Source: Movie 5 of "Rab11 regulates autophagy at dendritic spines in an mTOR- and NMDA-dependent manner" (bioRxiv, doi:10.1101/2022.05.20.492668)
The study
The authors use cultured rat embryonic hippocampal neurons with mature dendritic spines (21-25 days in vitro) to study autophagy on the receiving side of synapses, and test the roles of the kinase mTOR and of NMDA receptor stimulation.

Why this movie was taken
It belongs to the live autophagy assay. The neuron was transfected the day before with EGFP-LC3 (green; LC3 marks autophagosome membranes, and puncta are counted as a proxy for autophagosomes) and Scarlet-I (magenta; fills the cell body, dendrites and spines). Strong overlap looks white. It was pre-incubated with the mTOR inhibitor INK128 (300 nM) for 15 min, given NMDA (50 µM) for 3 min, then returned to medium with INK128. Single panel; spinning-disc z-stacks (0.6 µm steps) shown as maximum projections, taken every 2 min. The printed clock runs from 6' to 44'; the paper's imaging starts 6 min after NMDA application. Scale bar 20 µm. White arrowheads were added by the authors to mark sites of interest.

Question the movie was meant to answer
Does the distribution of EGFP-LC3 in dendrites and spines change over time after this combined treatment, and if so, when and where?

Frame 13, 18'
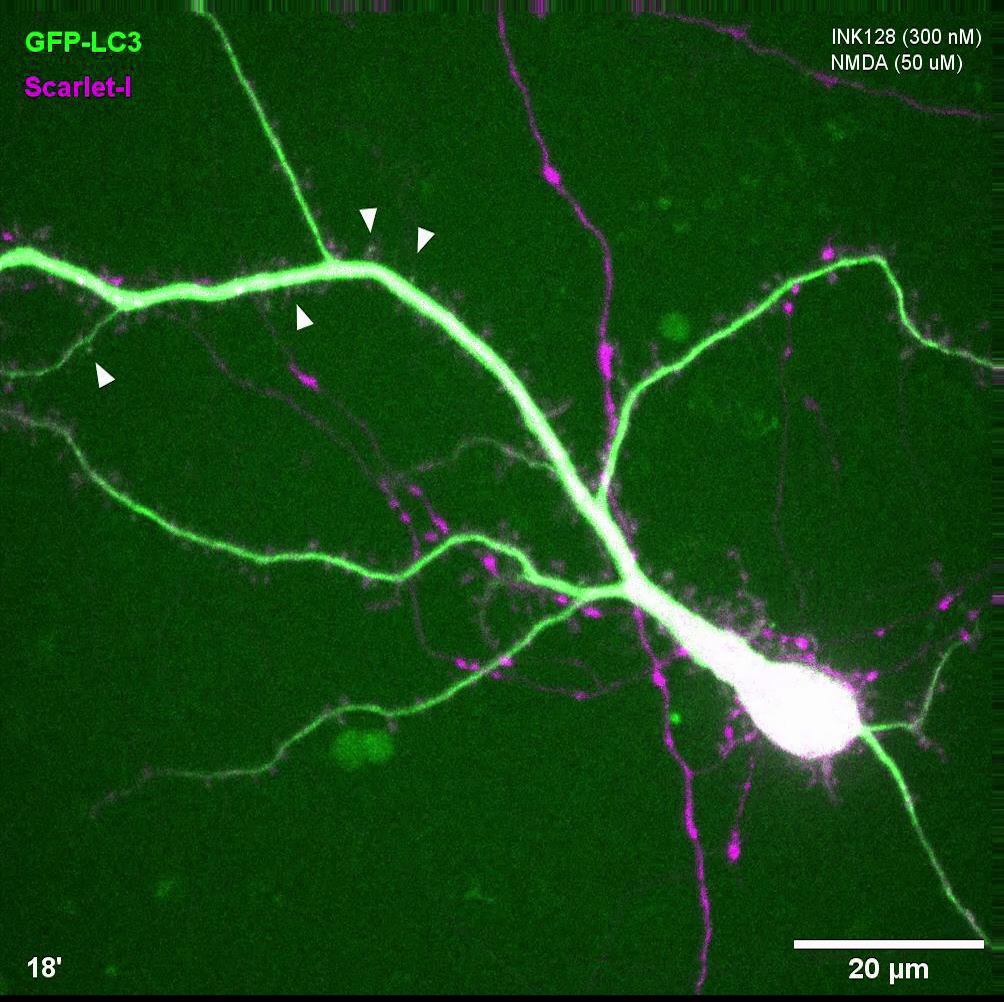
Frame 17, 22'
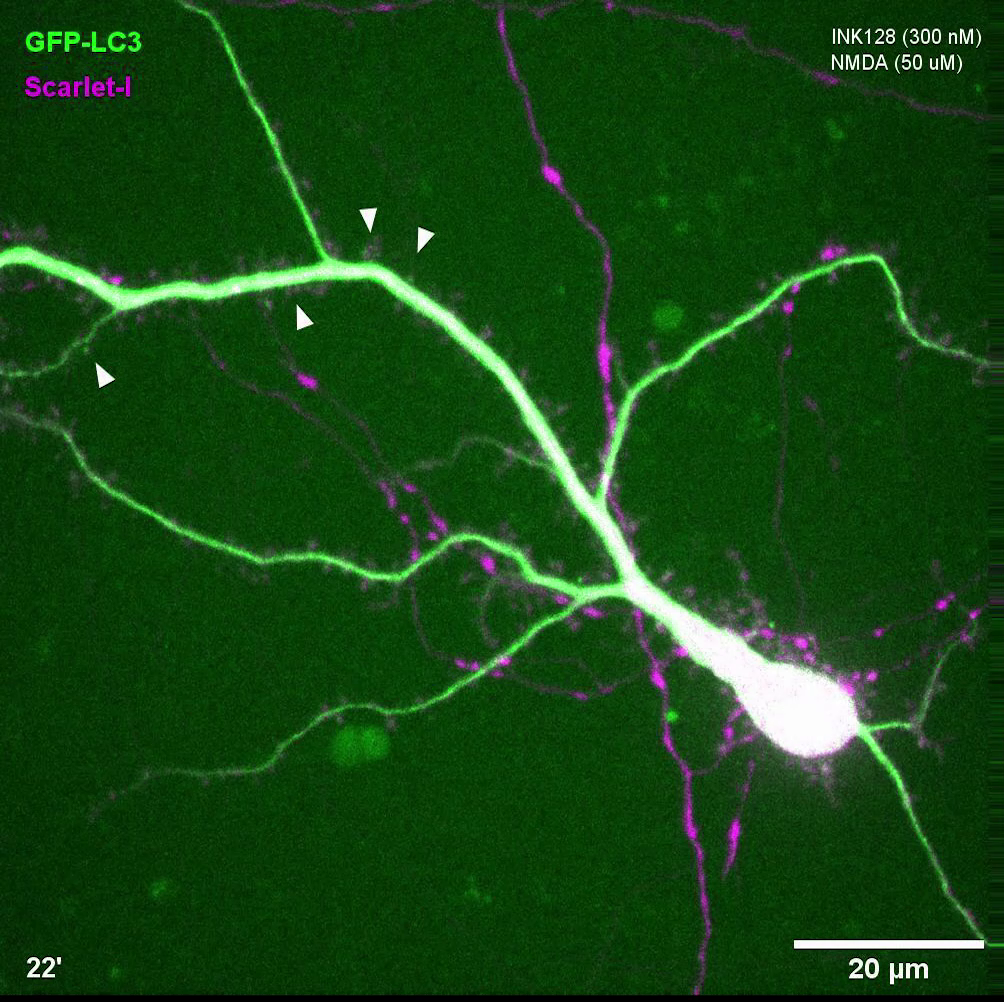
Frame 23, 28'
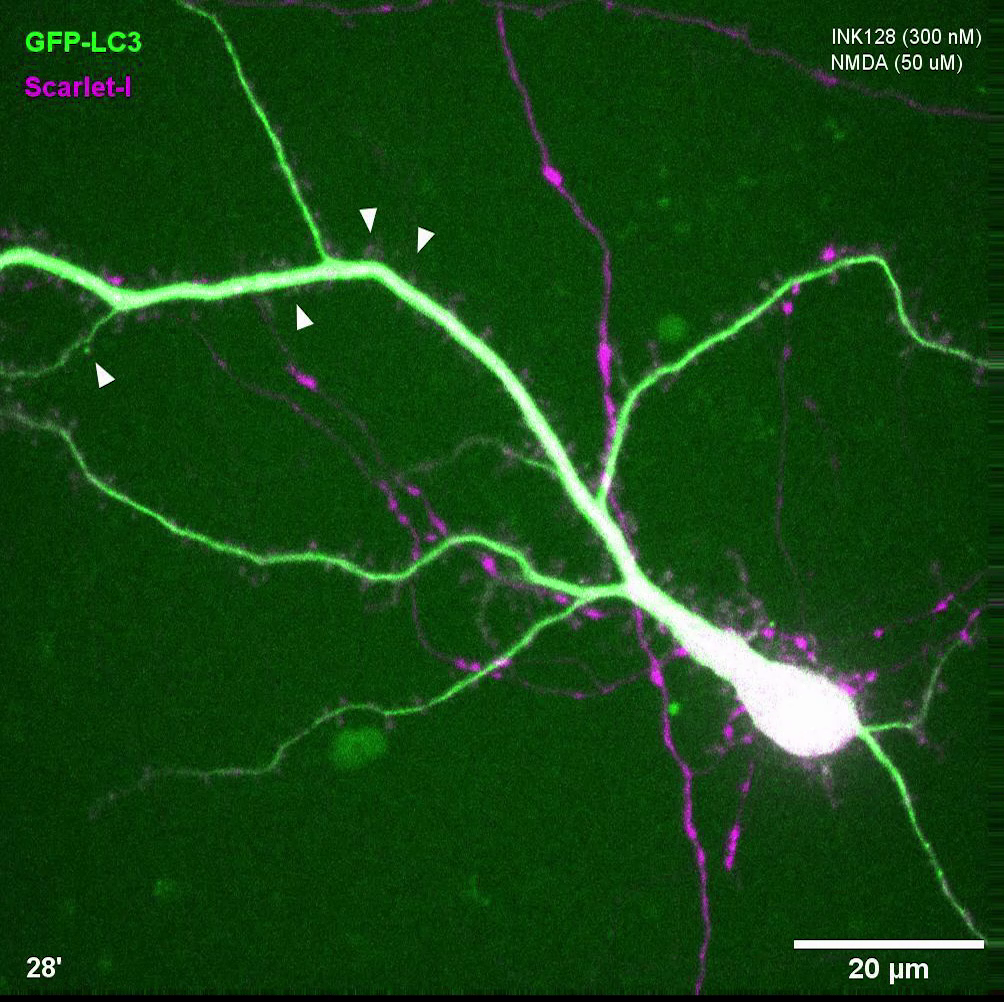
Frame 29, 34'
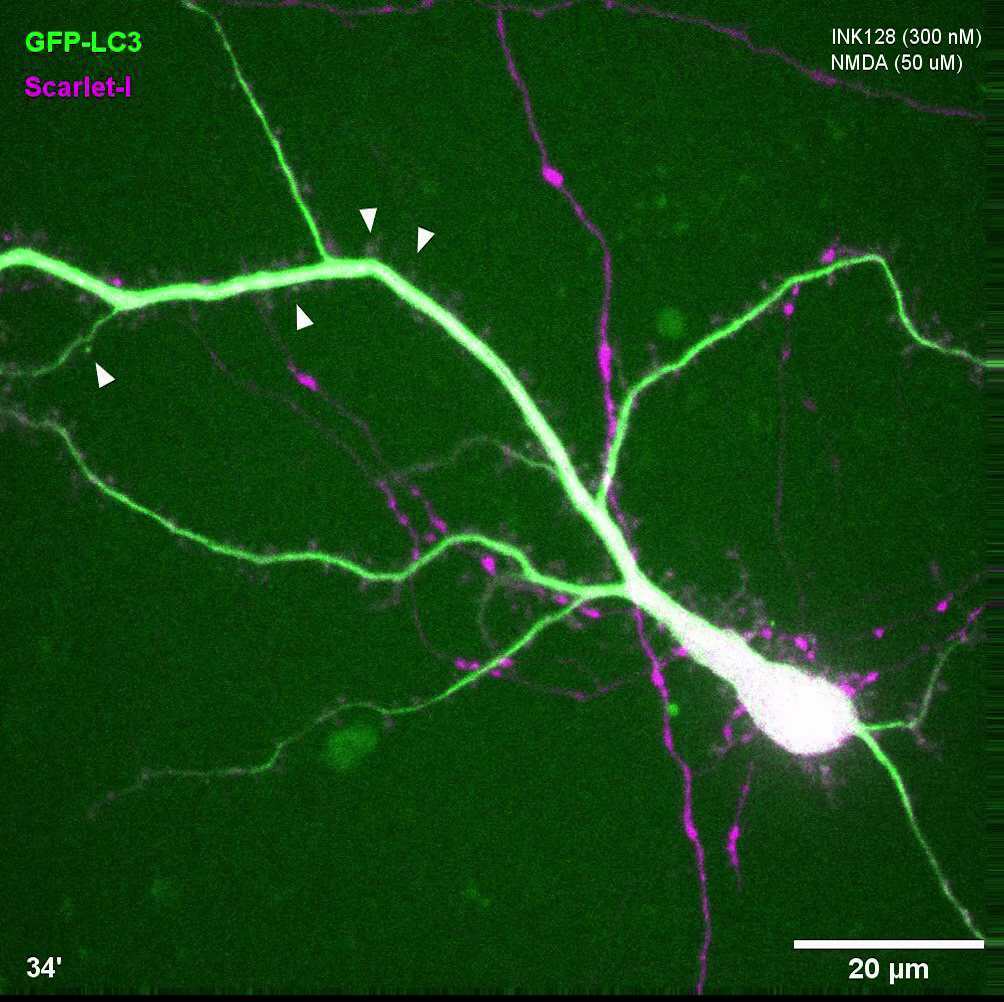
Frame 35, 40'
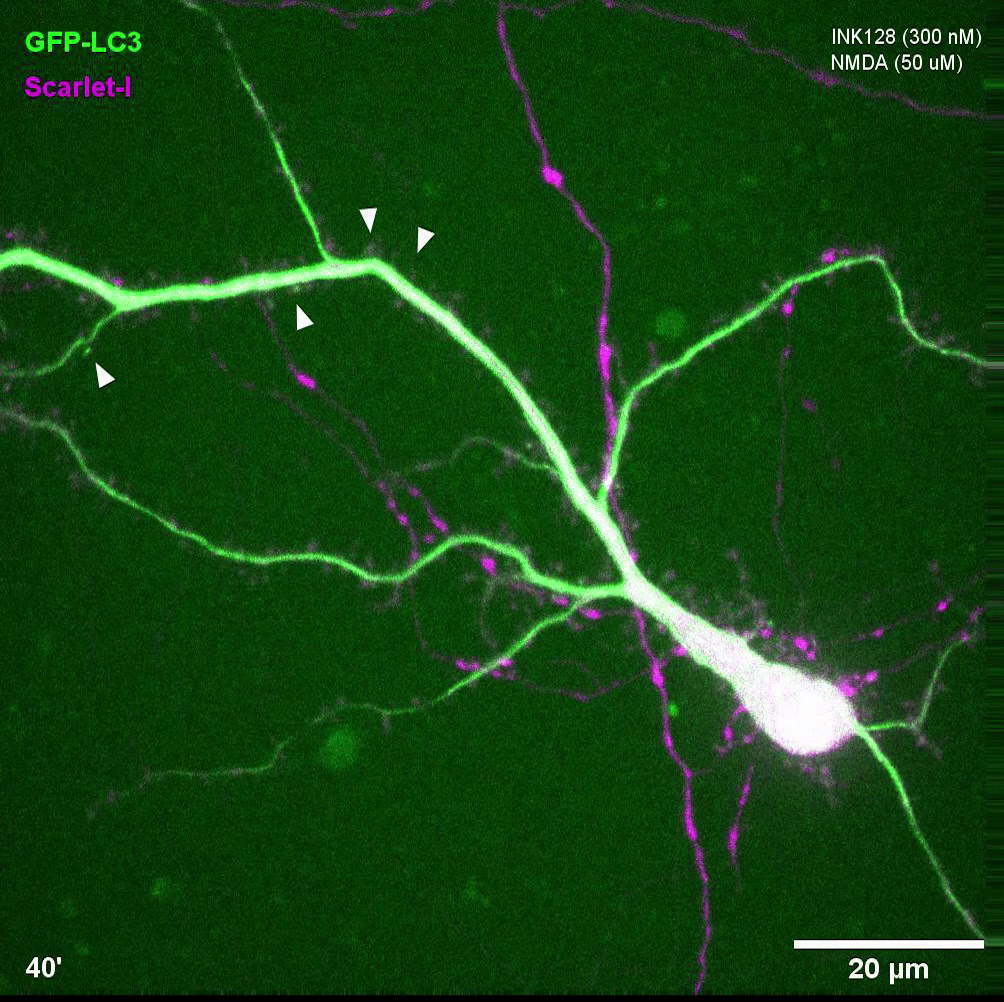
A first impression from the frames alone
An LC3 punctum appears, sharpens and stays in one pre-existing spine head. Seen: LC3 concentrates at 18 min, dims at 20, is compact by 26 and remains to 44 in a spine head that Scarlet-I outlined from 6 min. It moves only a few tenths of a micrometre, and LC3 nearly doubles between 22 and 28 min while Scarlet-I hardly changes. Known: lipidated LC3 marks autophagosome membranes, and LC3 can also form aggregates. Inference: a spine may form or capture an autophagosome and hold it there for at least 18 min instead of passing it to the shaft. The dim-and-recover phase before stabilisation could be a hesitant nucleation step, or a focus change.

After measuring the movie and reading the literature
Lasting LC3 spot in one spine, already published
After mTOR inhibition and a brief NMDA pulse, a spot of the autophagy marker LC3 appears in one already existing dendritic spine and stays there, brightening, until the recording ends, but this is the very spine the authors chose for their own figure and close-up movies.

One spine in one cell, already outlined by Scarlet-I at 6', gains a compact LC3 spot that is still there, brighter, at 44'. The tests that would fix its identity or cause cannot be run here: there are no pre-treatment frames, raw stacks, G120A-LC3, lysosome marker or untreated LC3 movie. What follows is a description of this spine and a bounded inference.

The first reader's description holds. LC3 is near background at 10-14', clear at 18', weaker at 20', compact by 26', and rises 1.8-fold between 22' and 28' while Scarlet-I stays level. The spot stays within about 0.26 um. Among 190 automatically picked Scarlet-positive positions it has the largest LC3 gain. It is not alone: four pass a new-and-persistent rule, of which one is a drifting body and one a fainter late spot that looks similar. Of the authors' four arrowed sites, only this one keeps a clear spot from 26' to 44'.

Two points need correcting. The dim frame at 20' is shared by Scarlet-I in the fitted amplitudes, though by peak intensity LC3 falls more, 29% against 14%. Focus or spine movement is a better account than hesitant nucleation. Second, the intensity does not settle after 26'. It ends higher, but with dips at 30-32' and 38', and the fill-normalised rise is significant in Movie 5 only.

Movies 6-8 are not replicates. They register onto this very spine at r = 0.99 with matching traces, and Fig. 5B shows it at 6', 14', 22' and 30' with an arrow. Independent repeats: none available.

The best account is the authors' own: an autophagosome-like structure appears in a spine after mTOR inhibition plus NMDA and here remains. Their group counts and the dominant-negative Rab11a result in their commentary, PMC11864627, argue against a treatment-independent aggregate for the class, but do not test this spot. Formation in place versus capture is undecidable at 2-min sampling, as they state. Faint LC3 at 6' that fades by 12' leaves the start uncertain.

Retention is also anticipated: events were counted whether puncta "remained at the spine, withdrew to the dendrite, or shuttled". PMC8814153 found, by EM after LTD, complete vesicles mainly in the shaft near spine bases and small unsealed vesicles in spine heads.

What is left is one intensity trace and one dwell time. That is a reason to measure dwell across many spines with G120A-LC3 and lysosome markers, not a finding. I score it low because the event is the authors' showcase example.

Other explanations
1. EGFP-LC3 aggregate or LC3 on an inclusion (about 0.2). For: immobility, continuing growth, overexpression. Against: treatment dependence at group level, weak promoter, high expressers excluded. Not tested at this site.
2. Arrival from the shaft rather than formation in place (even odds). The authors say 2-min intervals cannot separate these.
3. Crossing process or shaft structure overlaid by projection (about 0.05). Against: it tracks the Scarlet-I head, offset about 0.1 um. Raw stacks absent.
4. Focus, drift or display change as whole cause (under 0.05). Against: drift at most 0.4 px, no step in local focus measure, Movie 7 Scarlet flat while LC3 rises several-fold.
5. Present before treatment: not testable; faint LC3 at 6' in Movie 5 and Fig. 5B makes reappearance possible.
6. Hesitant nucleation at 18-20' (about 0.1): one frame, largely shared by Scarlet-I.

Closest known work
Nearest: the source preprint itself (opened), same event and same interpretation. Left as new: only the single-spine intensity trace and dwell of at least 18 min.
- PMC11864627 (opened), authors' commentary: LC3+ puncta "can arrive at the spine but also emerge in situ"; such spines changed less. Same claim, no single-site kinetics seen.
- PMC8814153 (passages read): LTD induces dendritic autophagic vesicles; by EM complete vesicles accumulate in the shaft, often within 1 um of the spine base, and small unsealed-looking vesicles are often found in spine heads. Differs: fixed EM, complete vesicles mainly in the shaft.
- PMC10528062 and PMC6625982 (search abstracts only).
Shehata 2012 and Kulkarni 2021 are cited by the source; not found and not read.

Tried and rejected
- First crop missed the site, corrected in a check.
- First scale bar detection picked the soma; an unrestricted registration locked on a different branch at 0.76; the restricted fit gave 0.99.
- Whole-field search ranked this site second behind the printed clock; many lower hits lie on bright processes.
- First comparison set of 178 left out the target because of its arrow; rerun with it included, N=190. Candidates are automatic, only the top ones were looked at.
- (666,706) is a drifting bright body beside an axon. (619,485) and (528,443) are fainter late LC3 spots with no author arrow.
- The window for the arrowed site at (290,288) reads high from 6' because of shaft light; its score is unusable before 42'.
- Searches for G120A or aggregate controls in neurons found nothing usable.

